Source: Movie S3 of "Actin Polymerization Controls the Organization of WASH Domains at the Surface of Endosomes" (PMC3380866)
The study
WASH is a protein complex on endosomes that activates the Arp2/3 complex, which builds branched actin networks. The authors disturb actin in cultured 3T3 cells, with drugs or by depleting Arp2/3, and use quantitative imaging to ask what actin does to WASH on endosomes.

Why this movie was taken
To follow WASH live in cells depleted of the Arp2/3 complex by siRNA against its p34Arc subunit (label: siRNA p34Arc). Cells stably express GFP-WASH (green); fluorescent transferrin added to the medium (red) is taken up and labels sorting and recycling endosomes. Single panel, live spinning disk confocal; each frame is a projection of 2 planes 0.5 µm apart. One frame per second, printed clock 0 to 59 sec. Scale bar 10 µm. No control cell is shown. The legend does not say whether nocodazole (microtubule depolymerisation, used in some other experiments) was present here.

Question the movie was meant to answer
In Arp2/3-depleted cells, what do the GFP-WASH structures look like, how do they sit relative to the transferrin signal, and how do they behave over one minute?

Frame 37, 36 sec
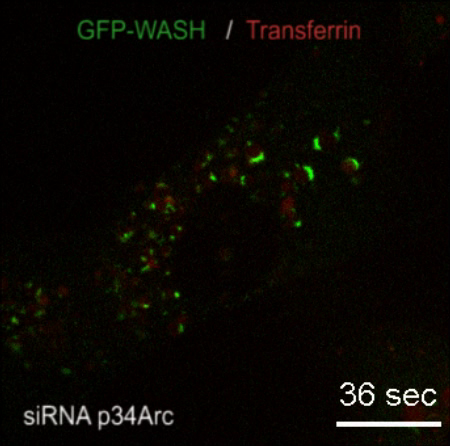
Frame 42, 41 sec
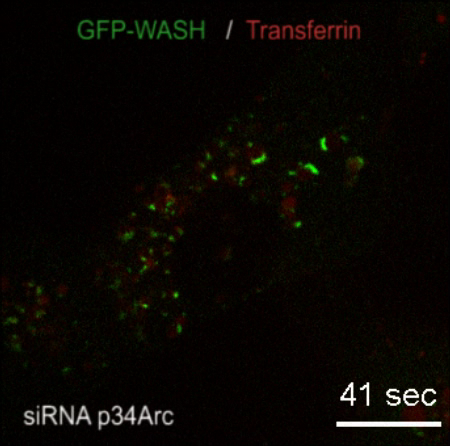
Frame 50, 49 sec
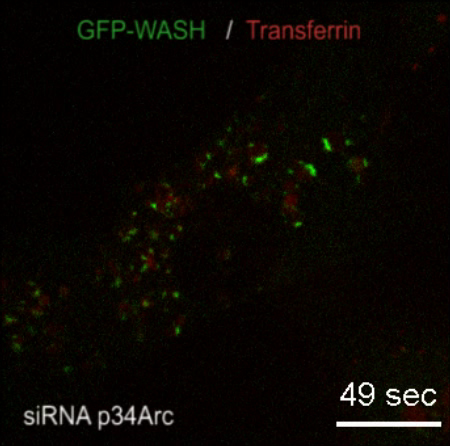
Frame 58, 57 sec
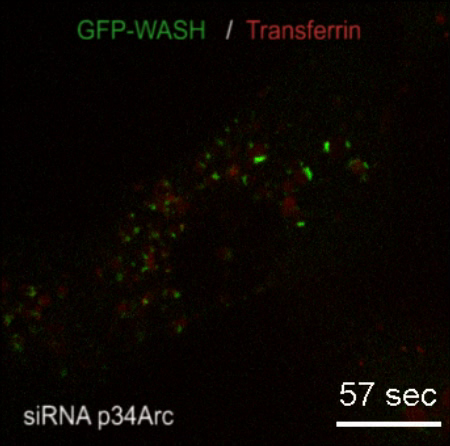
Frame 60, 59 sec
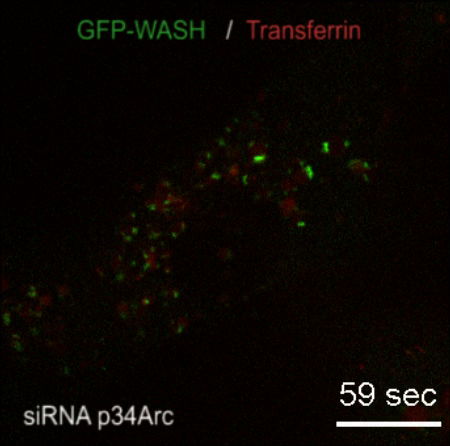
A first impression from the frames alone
A sharp WASH cap gives way in seconds to haze over the endosome, then to separate edge patches. In the frames, the crisp cap shortens from about 35 sec and becomes a diffuse signal over the still visible transferrin body by 41 to 43 sec. From about 49 sec WASH appears as weak separate spots at the edges, and no cap returns, while nearby arcs stay sharp. Inference: a cohesive domain may lose cohesion, spread in the membrane and re-form as several small ones, the reverse of the coalescence expected when actin is impaired. Rotation to a face-on view could give the haze, but fits less easily with the lasting multi-patch state.

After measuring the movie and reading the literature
WASH cap turns to haze; endosome possibly rolling
On one enlarged endosome a sharp cap of the WASH protein turns into a faint haze within about eight seconds; the endosome turns and shifts at the same moment, so a rolled cap is more likely than a cap falling apart, but this two-plane movie cannot decide.

Without the Arp2/3 complex, WASH gathers into large caps on enlarged endosomes. The first reader noticed one cap giving way to haze and then to edge patches, and suggested that it lost cohesion, the opposite of the coalescence the paper reports.

No z-stack exists, so the decisive test cannot be run, and this is one event on one endosome. The change itself is real. Between frames 36 and 45 the green maximum falls from 217 to 79 and the area carrying signal about doubles, while three nearby arcs stay sharp and dim slowly. Transferrin in the body barely changes. After bleach correction about two thirds of the WASH signal remains.

Several facts point to a rolling endosome. The arc's midpoint swings from about 95 to about 55 degrees over the first half minute, then to 17 degrees just as the cap collapses, and the body shifts 0.65 µm in the same seconds. I fixed cap size and amount from frames 31-33 and let only orientation and position vary: the fitted tilt climbs 39, 60, 68, 80 degrees, and this beats a cap that simply widens in all six time windows. The haze in the lower half later clears.

Other results go against it. A fixed, even cap fails in frames 47-60, where a bright patch persists at the right edge. Adding such a patch repairs the fit, and that side of the arc was already the brighter one, but it is an added assumption. A thin coat plus a small leftover cap, with some WASH lost, fits as well or slightly better in places. If WASH must be conserved, rolling wins three of four windows, with two more parameters. The side view never returns. The choice therefore rests mainly on the coincidence with turning and on the paper's report that WASH exchanges little without actin, measured with latrunculin.

Movie S4 showed no comparable event, but my screen missed the target too, so that absence counts for nothing.

The source paper prints this endosome in Figure 5C, with the haze plain at 40 s. The text I read does not mention it, and the Discussion says WASH spreading over endosomes was not observed. The authors acknowledge that domains leave the imaged plane. Abrupt 3D rotation of endosomes is documented elsewhere (PMC11304332).

My conclusion: observation confirmed; cause not decided. A rolled cap is favoured at about 60%, partial dispersal with loss at about 27%. Full z-stacks every second would settle it.

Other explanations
1. Partial dispersal over the endosome, with a small domain left and some WASH lost (about 27%). For: signal around the whole outline at frames 40-46 at nearly full body radius; image fits equal to or better than rotation when loss is free; about 1 µm of spread in 5-8 s is possible for a membrane protein (inference). Against: needs a continuing loss (total fitted about 0.95, 0.72, 0.57, 0.48 of the bleach-corrected amount in successive windows), whereas the paper's FRAP reports 80% immobile WASH over 3 min without actin (latrunculin, not Arp2/3 depletion); conserved versions fit worse in 3 of 4 windows; it coincides with turning and shift; the lower half clears.
2. WASH detaching without spreading (about 5%). For: about a third of the signal is unaccounted for. Against: it does not double the area.
3. Focus drift without rotation (about 5%). For: signal falls. Against: defocus of an unrotated cap does not spread it (area 0.8-1.2x), and transferrin is unchanged.
4. Bleaching or display (about 3%). Nearby arcs lose 18-26% gradually; the collapse is sudden and local.

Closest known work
PMC3380866 (source, opened): prints the same endosome in Fig. 5C; reports coalescence and cohesion; leaves the haze undescribed. 
PMC11304332 (passages opened): nearest for the favoured reading; endosomes with transferrin-coated gold rods show abrupt, intermittent 3D rotations in run and pause states. Same kind of motion; no WASH, no Arp2/3 depletion. 
PMC6028553 (passages opened): WASH and HRS in adjacent endosome subdomains; no cap dispersal in the passages read. 
PMC9274145, PMC8047104, PMC10776997: openings seen in search only. 
Six searches found no report of rapid WASH cap dispersal. Left as new if rotation is right: nothing beyond a caution about Fig. 5C.

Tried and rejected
Splices or repeated frames: none. Bleaching: too gradual. Pure defocus: does not spread signal. First model without focus offset predicted too much signal for most tilted caps; the offset was added afterwards. A uniform fixed cap alone was rejected for frames 47-60. A blob screen for repeats missed the target because its tracker drifted. Another candidate at (162,205) lies in a crowded cluster and changes gradually. The small spot below the endosome moves independently of the cap and has its own red signal in frame 1, probably a neighbour. Circle fits after frame 41 are unreliable. Models assume a sphere, an assumed blur and linear display below the ceiling; only 1-2 optimiser starts each. Checks failed on code errors.

